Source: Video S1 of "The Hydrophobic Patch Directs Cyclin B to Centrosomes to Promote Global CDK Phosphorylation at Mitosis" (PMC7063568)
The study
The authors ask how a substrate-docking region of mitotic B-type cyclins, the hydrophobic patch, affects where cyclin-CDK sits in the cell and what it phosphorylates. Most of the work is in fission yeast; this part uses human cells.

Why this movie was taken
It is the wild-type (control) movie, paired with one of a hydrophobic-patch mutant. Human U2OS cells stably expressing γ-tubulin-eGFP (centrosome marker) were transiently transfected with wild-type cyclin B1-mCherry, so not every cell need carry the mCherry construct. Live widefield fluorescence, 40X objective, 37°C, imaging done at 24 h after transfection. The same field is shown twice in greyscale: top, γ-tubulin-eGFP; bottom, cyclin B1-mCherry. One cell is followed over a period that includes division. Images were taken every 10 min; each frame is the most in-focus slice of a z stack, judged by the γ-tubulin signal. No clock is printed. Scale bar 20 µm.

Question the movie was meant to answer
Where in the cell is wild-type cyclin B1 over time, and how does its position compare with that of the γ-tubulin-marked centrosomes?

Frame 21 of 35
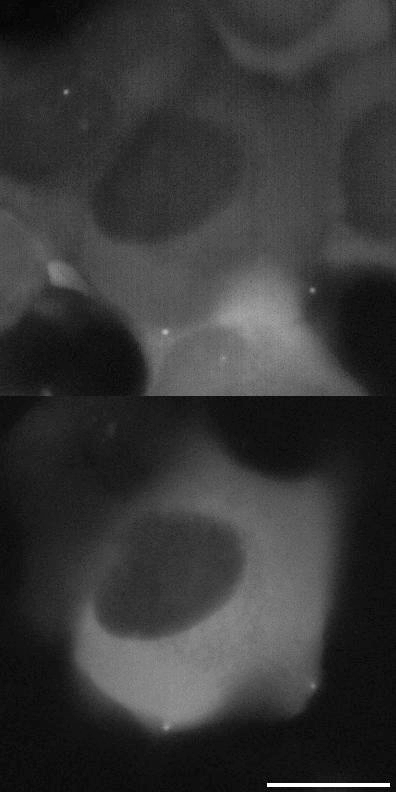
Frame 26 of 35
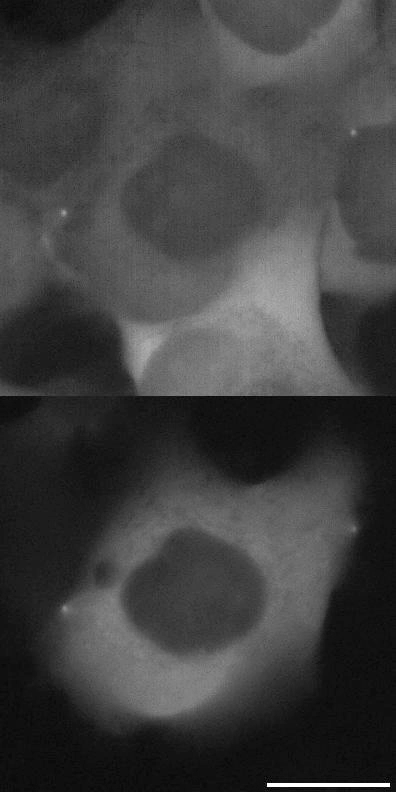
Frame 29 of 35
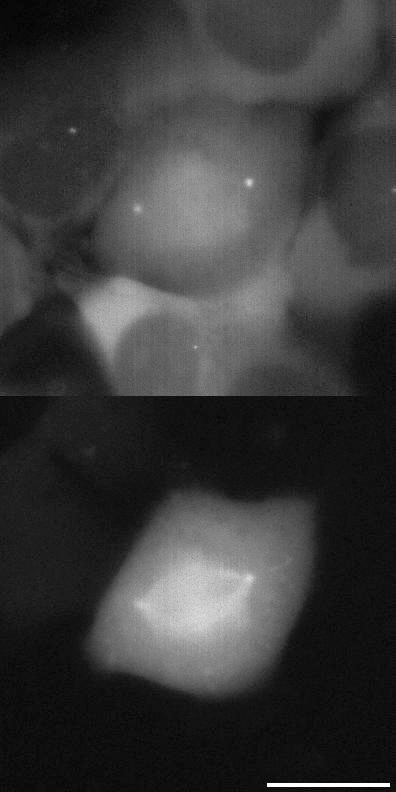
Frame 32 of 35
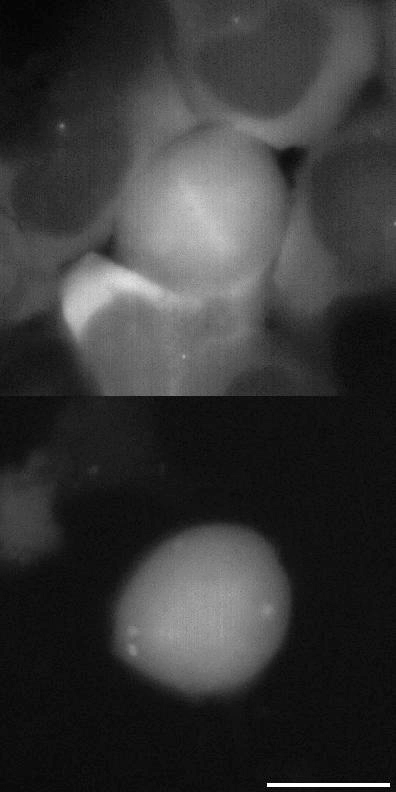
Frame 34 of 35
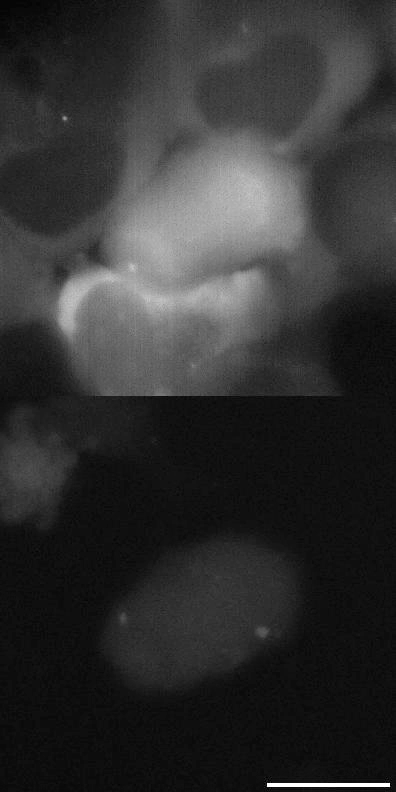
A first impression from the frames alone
Both centrosomes snap back from the margin to the nucleus in the same interval in which cyclin B1 fills the nuclear area. Between two frames both foci move inward by many micrometres, from about 46 to 22 µm apart, flank the nucleus symmetrically, and brighten in γ-tubulin, while nuclear exclusion of cyclin B1 ends. The cell is still spread, so rounding has not carried them in. Dynein recruitment to the nuclear envelope in prophase is known; that a single CDK1 rise switches force from cortex to nucleus is my inference. Simultaneity is limited by 10-minute sampling.

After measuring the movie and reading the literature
Far-flung centrosomes return to nucleus as mitosis starts
In one living human cancer cell, the two centrosomes wandered to opposite cell edges, almost 50 micrometres apart, and were back beside the nucleus within the same ten-minute step in which the mitosis-starting protein cyclin B1 entered the nucleus.

The cause proposed by the first reader, a single CDK1 rise moving force from cortex to nucleus, cannot be tested here: nothing measures CDK1, motors or order within ten minutes. What can be tested is the movement, in one wild-type cell and one mutant cell.

A dividing human cell usually keeps its centrosomes against the nucleus. The followed U2OS cell does not. Its pair splits at the cell margin and spreads along it, from 5 um apart in frame 16 to 49 um in frame 26. In frame 27 each lies under 1 um from the visible edge, 7 and 16 um outside the nuclear rim. In frame 28 both are at the rim, on opposite sides, 22 um apart.

The return is real. Both colours mark both foci, none remains at the margin, and there is no splice. The foci moved 9 and 16 um while the local edge withdrew 2-4 um and the footprint shrank about 12%, so rounding contributes little, though it has begun. Meanwhile cyclin B1 goes from excluded to enriched in the nucleus (0.53 to 1.18), and focal gamma-tubulin about doubles while bystander regions change under 10%.

Some measurements soften the word snap. The left centrosome had been nearing the nucleus since about frame 21, one earlier step reached 11 um, and cyclin had drifted slightly upward beforehand.

The mutant cell gives partial support. Centrosomes 11-15 um away are near or over the nucleus one frame later, when cyclin is only partly in (0.24 to 0.47, then 1.28). But that pair had not separated, the masks are poor, and the two colours disagree about the nucleus.

The likeliest reading is prophase recapture of untethered centrosomes, using machinery known in U2OS and HeLa: dynein loaded on nuclear pores after CDK1 and PLK1 act. Release of outward force is a serious rival, because U2OS centrosomes reach the nucleus without dynein, and with Cdk1 inhibited, once Eg5 is blocked.

The paper prints frame 28 as Fig. 4C, the first time point with nuclear cyclin, but does not describe or plot the return in what I read. The nearest published result is centrosome detachment in LINC-disrupted RPE-1 cells that recovers at mitotic entry. What remains new is the size of the excursion and the joint return in the interval of cyclin entry, in one cell that overexpresses cyclin B1. I call it a new case of a known kind. Imaging every 15-30 s with dynein and CDK1 reporters, acute CDK1, PLK1 or dynein inhibition, and untransfected controls would decide.

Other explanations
1. Release rather than capture: loss of Eg5 or cortical outward force, then centring by microtubules and actin; about 20% alone, and may act together with capture. For: dynein- and Cdk1-independent congression. Against: Eg5 normally drives separation in prophase (established knowledge); not tested here. 2. Rounding or retraction drags them: about 5%. Edge moved 2-4 um, centrosomes 9 and 16 um, ending 6-11 um inside. 3. Envelope already open and spindle forces collect them: about 8%. Green nuclear signal is still slightly low at 28 (0.94) while cyclin is enriched (1.18), and a faint rim persists; partial permeability remains possible. 4. Artefact (z choice, mistaken identity, splice): about 2%. Both colours mark both foci in frames 16-28 and none remains at the margin. Separate question, unresolved: cyclin B1 overexpression or one odd cell may have caused the excursion. No untransfected dividing cell was followed; the authors excluded the highest expressers.

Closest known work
Nearest: PMC10791920 (opened): LINC-disrupted RPE-1 centrosomes detach from the envelope early in prophase and the displacement decreases as cells enter mitosis. Same: late recovery of detached centrosomes. Different, and left as new: a U2OS cell without LINC disruption (though overexpressing cyclin B1), separation near 50 um along the margin, and return of both in the 10-min interval of cyclin B1 entry. PMC2850381 (opened): U2OS control centrosomes close to the envelope in prophase, 9.8 um apart at breakdown; dynein loss leaves them far away at breakdown. PMC7262599 (opened): separated centrosomes congress in U2OS on Eg5 inhibition with Cdk1 inhibited; about 10 um apart before breakdown normally. PMC10140047 (opened): CDK1/PLK1-BICD2 tethering. PMC13434721 (opened): cyclin B1 entry and dynein loading coupled. PMC6400558 (opened): Hook2 loss detaches centrosomes to 3.3 um without delaying breakdown. PMC8014196 (opened): review. Not readable: PMC2872909 and PMC3051818.

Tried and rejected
Automatic nuclear masks failed at frames 20-24 and were replaced by hand-seeded ones; frame 25 is over-segmented there, so 8.7 um from a check is preferred. mmc5 masks failed at frames 11-12; hand-placed circles used instead. The mCherry fit at frame 29 is contaminated by spindle signal. Rejected after checks: splice, field shift, display scaling, rounding as main mover. Could not be run: order within 10 min, CDK1/PLK1/dynein/Eg5 dependence, untransfected control cells. Title and abstract searches for a spontaneous margin excursion and return in unperturbed human cells found none, which is weak evidence of absence.

